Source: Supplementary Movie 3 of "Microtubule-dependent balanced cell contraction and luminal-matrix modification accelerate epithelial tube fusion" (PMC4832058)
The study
The authors film living Drosophila embryos to study how tip cells of tracheal branches, called fusion cells, connect separate tubes into a network. They examine the cytoskeleton, cell adhesion, cell shape and secretion in these cells.

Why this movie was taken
It is part of the basic description of the cytoskeleton in dorsal-branch tip cells, with no perturbation mentioned. btl-Gal4 drives both markers in tracheal cells: tau-RFP labels microtubules and GFP-moe (GFP-moesin) labels F-actin. Three stacked panels: top, tau-RFP in grey; middle, GFP-moe in grey; bottom, apparently the merge, tau-RFP red and GFP-moe green (overlap yellow). Confocal time-lapse; the printed clock runs from 0 to 1 h 31 min over 183 frames, about 30 s apart. The scale bar is probably 10 µm, as in the related figure, but its length is not given for the movie. The imaged area sits differently in the black frame at the end; the reason is not stated.

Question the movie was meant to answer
How are microtubules and F-actin distributed in tracheal tip cells, including any protrusions, and how does this change over time?

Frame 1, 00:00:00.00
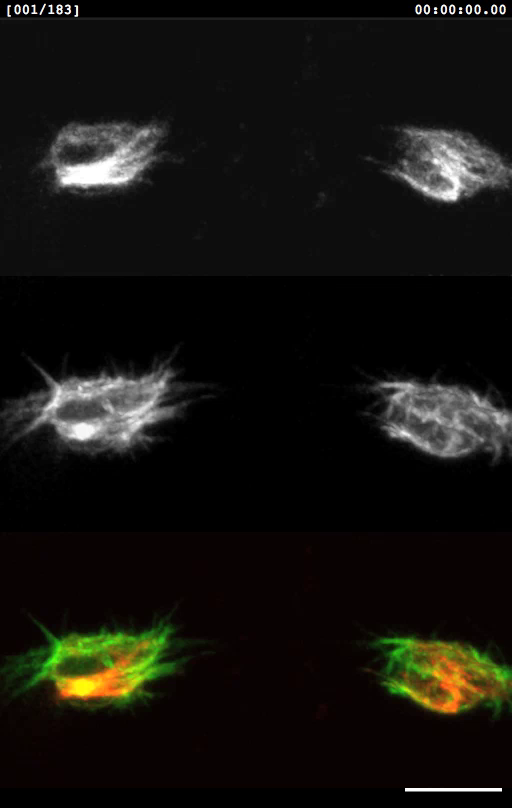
Two tip regions of the *Drosophila* embryonic tracheal system lie apart here, probably dorsal branches from opposite sides of the embryo, although the frame alone cannot establish that. Each dorsal branch is led by a fusion cell and a terminal cell. From other work, FGF (Branchless) signalling through its receptor Breathless drives branch outgrowth, but once specified the two part ways: terminal cells are attracted by FGF, whereas fusion cells are repelled and reach with filopodia for their partner at the dorsal midline (PMC5117212). Partners then build an E-cadherin contact and lay actin and microtubule tracks along which, in the dorsal trunk, the lumens join (PMC5028017). Actin normally powers exploratory filopodia, while microtubules support cell shape and directed transport. Because btl-Gal4 labels all tracheal cells, the markers do not tell fusion from terminal cells.

At the start the tips are still searching: no labelled contact bridges the gap, roughly 22 µm if the bar is 10 µm. GFP-moe outlines an actin-rich cortex and many filopodia, some reaching into the gap and others pointing elsewhere. Tau-RFP shows microtubules bundled mainly within the cell bodies, curving around dark ovals that are probably nuclei. Most filopodia carry little tau-RFP, but a few thin microtubule strands enter the protrusions facing the gap, notably from the right-hand group, so microtubules are not strictly confined to the cell body.

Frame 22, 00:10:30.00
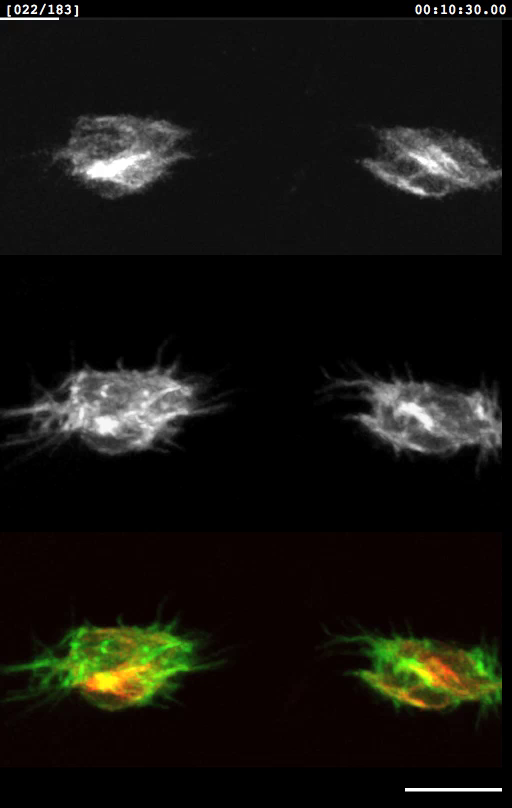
The two tips are closing on each other but have not touched: the gap between cell bodies shrinks from about 22 to 18 µm (if the bar is 10 µm), a measure that holds even if the embryo drifts. Both sides seem to contribute, and filopodia still probe empty space between them.

The filopodia turn over within minutes. The left group's prominent rear spike is lost early and new ones sprout elsewhere, while the right group ends with longer filopodia facing its partner. Such turnover fits repeated actin polymerisation and retraction, sampling for guidance cues or a partner.

Microtubules rearrange more slowly within the cell bodies. On the right, the curved array gives way to a straighter oblique bundle; on the left, the dense bundle tilts toward the gap. Short tau-RFP strands enter protrusion bases, but most filopodia remain actin-only. A bright internal GFP-moe patch builds beside the right bundle, and the left's persists; these could be apical, lumen-associated actin, or simply overlapping membranes.

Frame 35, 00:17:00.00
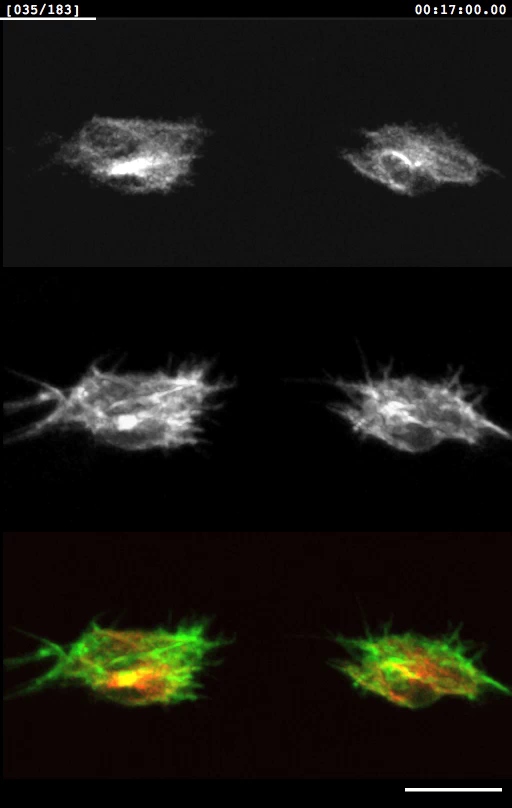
The two tips keep converging without touching: the gap between cell bodies narrows fairly steadily from about 18 to 14 µm (if the bar is 10 µm). The most extended visible filopodia now end roughly 5 µm apart, so direct filopodial contact may come before the cell bodies meet.

The left group broadens its front into a blunt, actin-rich face. A spray of filopodia erupts from its lower front corner around 14 minutes and then shortens, while GFP-moe strengthens at the upper corner by 17. The right group's long forward filopodia are largely replaced by shorter ones, with one faint long extension remaining, so its earlier bias toward the partner was not stably kept.

Tau-RFP strands briefly reach into the left group's lower protrusions, suggesting that microtubules sometimes follow actin outward. The right group's oblique bundle gives way to a curved array around a dark oval, probably a nucleus. The left internal GFP-moe patch persists beside the microtubule bundle, which makes chance membrane overlap less likely but does not prove a lumen.

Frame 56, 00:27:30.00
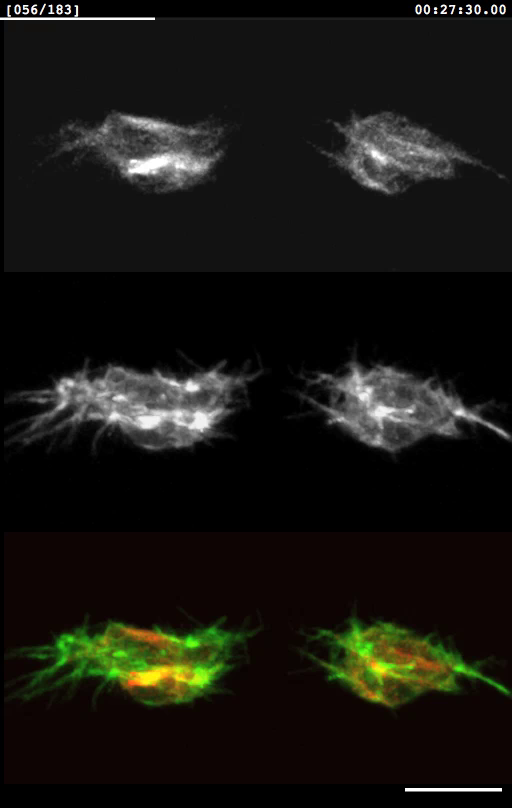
The tips are still converging without contact: the gap between cell bodies narrows from about 14 to 11 µm (if the bar is 10 µm), and opposing filopodia now end only 2 to 3 µm apart. From about 24 minutes both fronts carry longer forward filopodia, and the right group's fan out, so it has rebuilt its reach toward its partner. The left group also spreads many filopodia rearward, so exploration is not directed solely across the gap.

The left group's internal actin is reorganising. Its single GFP-moe patch gains a streak from about 24 minutes and then a second bright focus nearer the front, while the adjacent microtubule bundle also extends forward. This shared orientation suggests a polarised axis, perhaps for transport toward the future contact site or apical actin advancing, though no lumen is visible.

On the right, faint tau-RFP strands enter protrusions facing the gap, and a clearer one runs along the thick rear process. Most fine filopodia remain actin-dominated.

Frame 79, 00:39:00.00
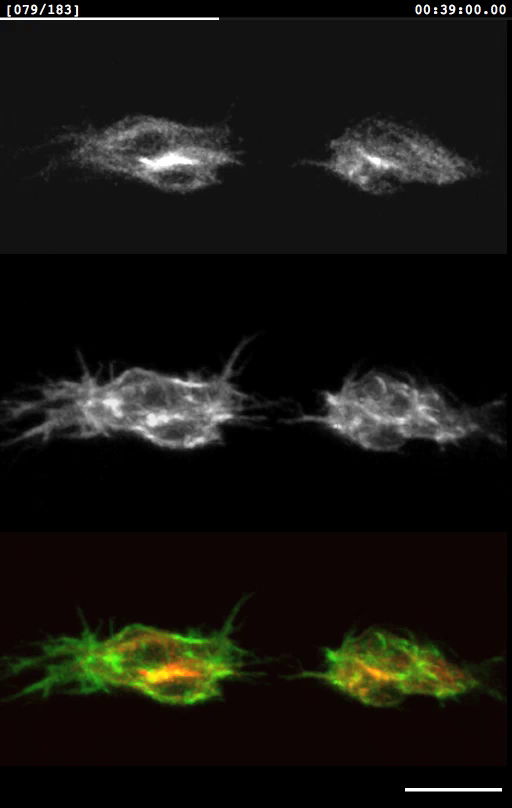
The tips enter filopodial contact, or something very close to it, although their cell bodies remain about 9 to 10 µm apart (if the bar is 10 µm) and convergence has slowed to roughly 0.2 µm/min. From about 31 minutes a thin, curved actin filopodium from the left group's upper front crosses the gap, and by 33 it appears to meet the right group's filopodia. The link is clearest around 33:30 and can be followed, thin but unbroken, until about 36, while its base thickens. From 37 several opposing filopodia interdigitate instead, giving only faint overlap. Because touch is inferred from overlap, and adhesion is unlabelled, these are probably early encounters that precede a stable E-cadherin contact.

Microtubules already follow actin into these contacting protrusions: a faint tau-RFP strand enters the left filopodium's base around 32 to 34 minutes, and from 38:30 another runs along the right group's straight, forward actin spike. Microtubules may therefore selectively enter, and perhaps stabilise, partner-facing protrusions. Meanwhile the right's bright rear process fades, and the left's lower front spray has retracted. The left's front actin focus proves short-lived, weakening the idea of apical actin steadily advancing.

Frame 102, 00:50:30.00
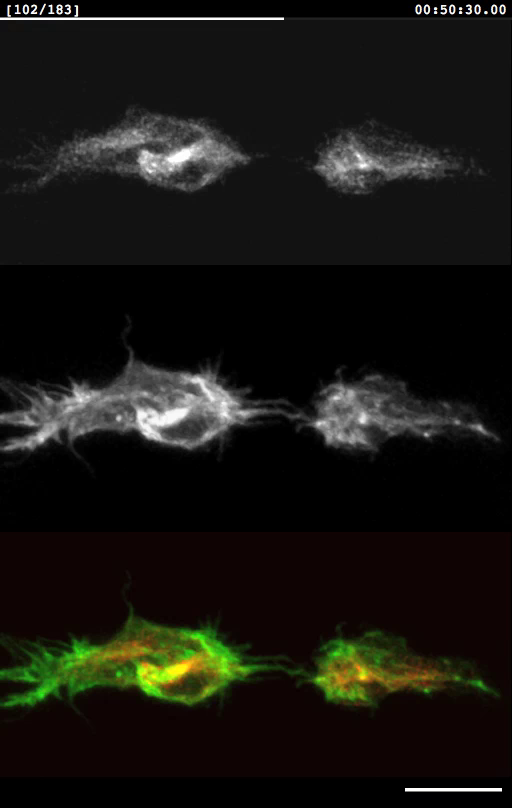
The two tips now hold a more sustained filopodial connection, a step beyond the earlier encounters. From about 41 minutes some actin always spans the gap: the left group's forward filopodia first meet the right group's spike, then several cross by 45, and by 50:30 a few roughly parallel ones span it. Individual filopodia are replaced, so the link is kept up by turnover rather than by one lasting filopodium. Meanwhile the left's upper-front spike gives way to a short-lived spray and then to stubble, so long protrusions at the front become concentrated toward the partner. Cell bodies close only slightly, to about 7 to 8 µm (if the bar is 10 µm); adhesion remains unproven.

From about 42:30 a tau-RFP strand extends from the left front, passes mid-gap by 45 to 46:30, then mostly withdraws by 50:30, leaving a tapered tip and faint traces. Microtubules thus enter bridging protrusions but are not yet stable there. The right's forward strand shrinks to a faint trace, while its microtubules align along a narrowing rear process.

From 43 minutes the left's internal actin grows into a hooked, bright structure closely matching the microtubule bundle beside a probable nucleus. This may be an apical domain being built; its rear arm, by 49 an oblique line behind the nucleus, may instead be a cell–cell boundary. No lumen is visible.

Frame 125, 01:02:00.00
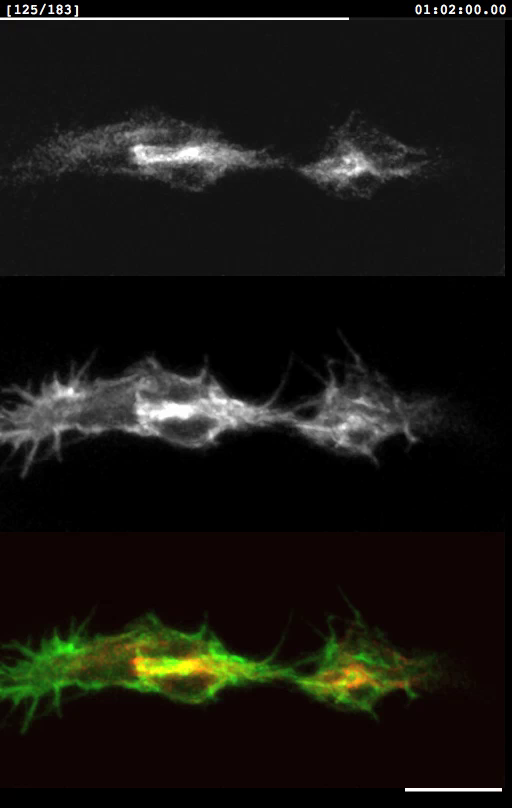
The tips consolidate their filopodial contact into a thicker bridge, and microtubules now advance into it, mainly from the left. Separate filopodia, still linked at 52 to 52:30, gather into a stronger actin strand by 54, and from about 60 both fronts taper into it. Thin tau-RFP strands reach across intermittently, faintly from 55 and more clearly at 57 and 59:30, without yet forming a steady band. Actin contact thus precedes the main microtubule advance, perhaps because contact stabilises incoming microtubules, although adhesion remains unlabelled.

The left tip cell's hooked microtubule bundle straightens along the contact axis, together with its internal actin. From about 55 minutes a GFP-moe line, probably a cell–cell boundary, runs right across behind the nucleus. Some tau-RFP signal still continues past it into the stalk until about 60; within the next minute this weakens and the bright bundle ends abruptly at the line. A focal change could contribute, since both markers change there together. This suggests a single, probably fusion, cell with a bundle reaching from its rear junction toward its partner, suited to directed secretion; no lumen is visible. Filopodia elsewhere persist, and the right group sprouts new lateral ones, so contact has not silenced exploration.

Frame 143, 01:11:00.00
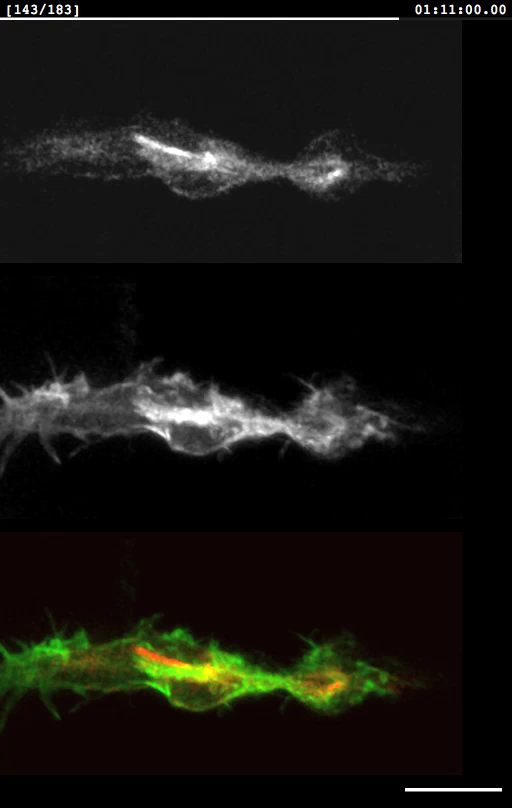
The tips now pull together into one narrow, continuous neck, and microtubules come to fill it. The neck shortens from about 8 to 4 µm (if the bar is 10 µm), faster than during the preceding slow phase. The stray microtubule strands across it give way from about 64:30 to a steady link that thickens into a dense continuous band by 71. Because both cells carry the same markers, this could be microtubules abutting the contact from each side rather than crossing between cells. The long filopodia flanking the gap shorten mostly after 63:30, so exploration near the contact quietens as it matures, perhaps because adhesion redirects actin to the junction.

The left tip cell shortens slightly between its rear boundary and the contact, while its brightest microtubules shift forward, from roughly a third to nearly half of its length. A companion movie of fusion cells in the same study marks a similar forward shift of the microtubule focus, which supports calling this a fusion cell.

The left bundle condenses into a thin rod. From 65 minutes its rear part separates from the GFP-moe mass, then tilts away while its front stays on it, so bundle and internal actin are neighbouring structures rather than one shared track. On the right, a short bright bundle forms inside the cell body. No lumen is visible.

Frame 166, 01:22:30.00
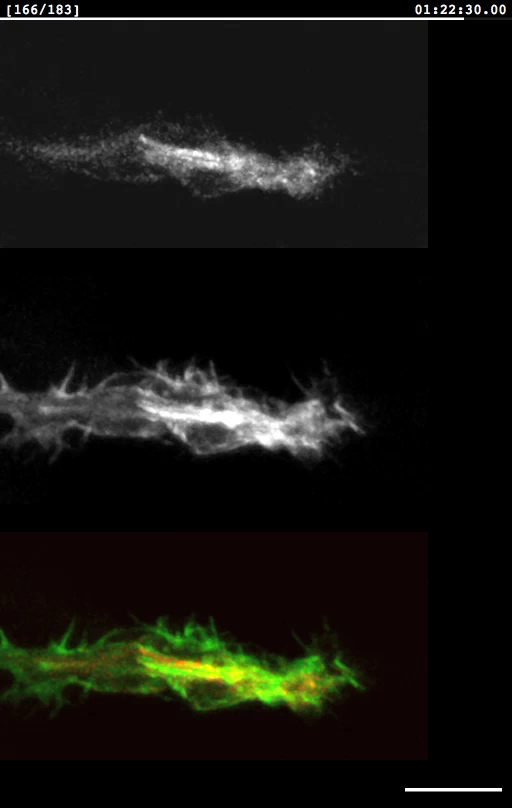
The joined tips compact, turning their narrow neck into a thicker contact. The right cell is drawn toward the left cell's probable nucleus, shortening their centre-to-centre distance from about 12 to 10 µm (if the bar is 10 µm), and the waist between them doubles from about 2 to 4 µm wide, mostly between 73 and 79 minutes. The densest microtubules of the two cells approach from about 14 to 10 µm apart, so the inner cytoskeleton moves toward the contact as the cells shorten. Contraction of the fusion cells is a likely cause: in the same study, fusion cells with inhibited myosin accumulate a junction marker at the contact but fail to contract. Myosin is not labelled here.

GFP-moe at the neck keeps brightening until about 74 minutes, when it reaches the display limit, and stays there, so actin is concentrating at or near the interface. This could be junctional actin or apical actin preparing for lumen connection; cell overlap could also raise the signal, and no lumen is visible.

Microtubules continue to span the contact, but as a wider, more diffuse array. The right cell's short bundle disperses by about 77 minutes, while the left's rod dims, partly perhaps through bleaching, and swings back alongside the internal actin, although the two structures remain distinct. Filopodia still turn over on the outer surfaces, so quieting is at most local to the contact.

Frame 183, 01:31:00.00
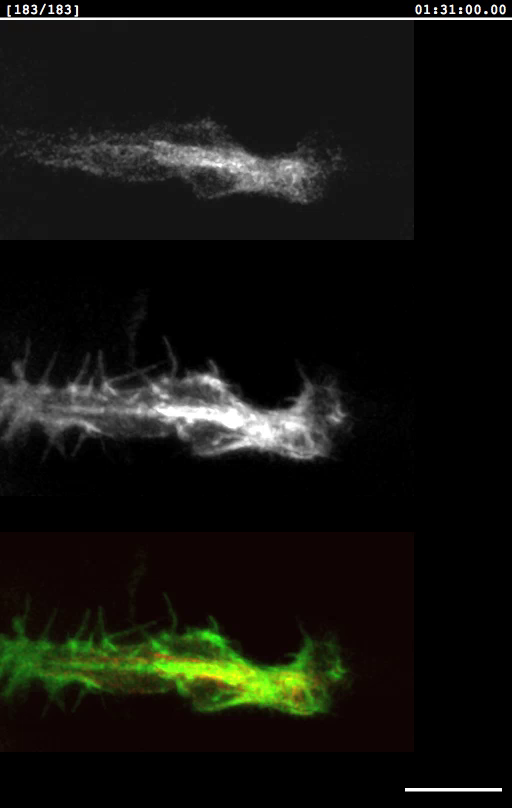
The joined tips keep compacting behind a contact that no longer widens. The waist stays about 4 µm across (if the bar is 10 µm), but the left tip cell shortens from about 13 to 11 or 12 µm between its rear and the contact, and the densest microtubules of the two cells approach from about 10 to 7 µm apart, almost as fast as before. Contraction therefore probably continues inside both cells after the interface has formed, carrying the microtubules toward it, although focal shifts and fading tau-RFP make these lengths approximate. GFP-moe strands from both cells converge on the pinched waist, most clearly around 87 to 88 minutes, as expected for actin anchored at a junction. A second bright focus in the right cell at 89:30 is gone by 91, so it is not a stable new domain.

Tau-RFP still spans the waist. The left rod keeps a sharp rear end until 89:30, but by 91 it blends with diffuse microtubules in the trailing stalk. A thin GFP-moe line there now lines up with the tip's internal actin, perhaps apical actin along the future lumen path, though a focal shift could contribute.

Filopodia over the left tip shorten mainly after 87 minutes, while long ones persist along the stalk. The movie ends with cytoskeletal continuity across the contact; lumen fusion is not shown.

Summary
Two tracheal tips, probably led by fusion cells, met and joined by extending actin first and bringing microtubules in behind it. From 0 to 27 minutes the tips converged from about 22 to 11 µm apart (if the bar is 10 µm), while GFP-moe filopodia turned over within minutes and microtubules stayed mainly in the cell bodies. Filopodia probably first touched around 31–33 minutes, as convergence slowed. From about 41 minutes an actin link was always present, maintained by changing filopodia, and it strengthened from about 53. Thin microtubule strands crossed intermittently from 55–57, then a steady link from about 64:30 grew into a continuous band by 71. The neck shortened, brightened in GFP-moe from about 62 and thickened mostly between 73 and 79. The cells then kept shortening behind a pinched, actin-rich contact until 91, and their densest microtubules moved toward it. In other work on the dorsal trunk, fusion cells build an E-cadherin contact with actin and microtubule tracks, and targeted secretion connects their lumens (PMC5028017). This sequence fits that preparation, but adhesion, secretion and lumen were not labelled, and no fused lumen was seen.

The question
The movie answers partly: clearly for the overall distribution, less so for individual cells and the contact. F-actin fills the cortex and nearly all filopodia, with a bright internal pool, whereas microtubules are concentrated in the cell body, often as a bundle beside that pool (0 and 17 minutes). Microtubule strands enter only some protrusions and may withdraw, including partner-facing ones (32–34 and 42:30–50:30). As the link strengthens, microtubules fill the bridge and span the neck (64–71 minutes), then remain across the contact as a more diffuse array (91 minutes). Within the left tip cell the densest microtubules shift forward, from about a quarter of the way from its rear at 58 minutes to past the middle by 80–91. Shared markers cannot separate fusion from terminal cells, or show whether microtubules abut or overlap at the interface.

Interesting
First, convergence had three phases: roughly 0.45–0.5 µm/min at first, about 0.2 µm/min or less from 28 to 61 minutes, then about 0.35 µm/min between the two cells' microtubule foci until the end. The last phase is probably contraction pulling through the new contact rather than migration; the left cell shortened by 3–4 µm, and in the same study myosin inhibition left fusion cells unable to contract. Confidence is moderate, from one pair. Cutting the bridge by laser and measuring recoil, with labelled myosin, would test it here.

Second, the stalked tip's microtubule bundle became a rod that tilted away from the internal actin, then returned (65–82 minutes). The separation is fairly clear; a secretory track that is re-anchored is a guess. Labelled vesicles, plus-end and apical markers, and local microtubule severing would test it.

Third, filopodia shortened beside the contact after 63:30 but persisted along the stalk, where new cell contact was not seen. Contact may locally suppress protrusion, though stalk filopodia could belong to terminal cells. Confidence is low to moderate. Single-cell labelling, with E-cadherin loss in fusion cells, would help.

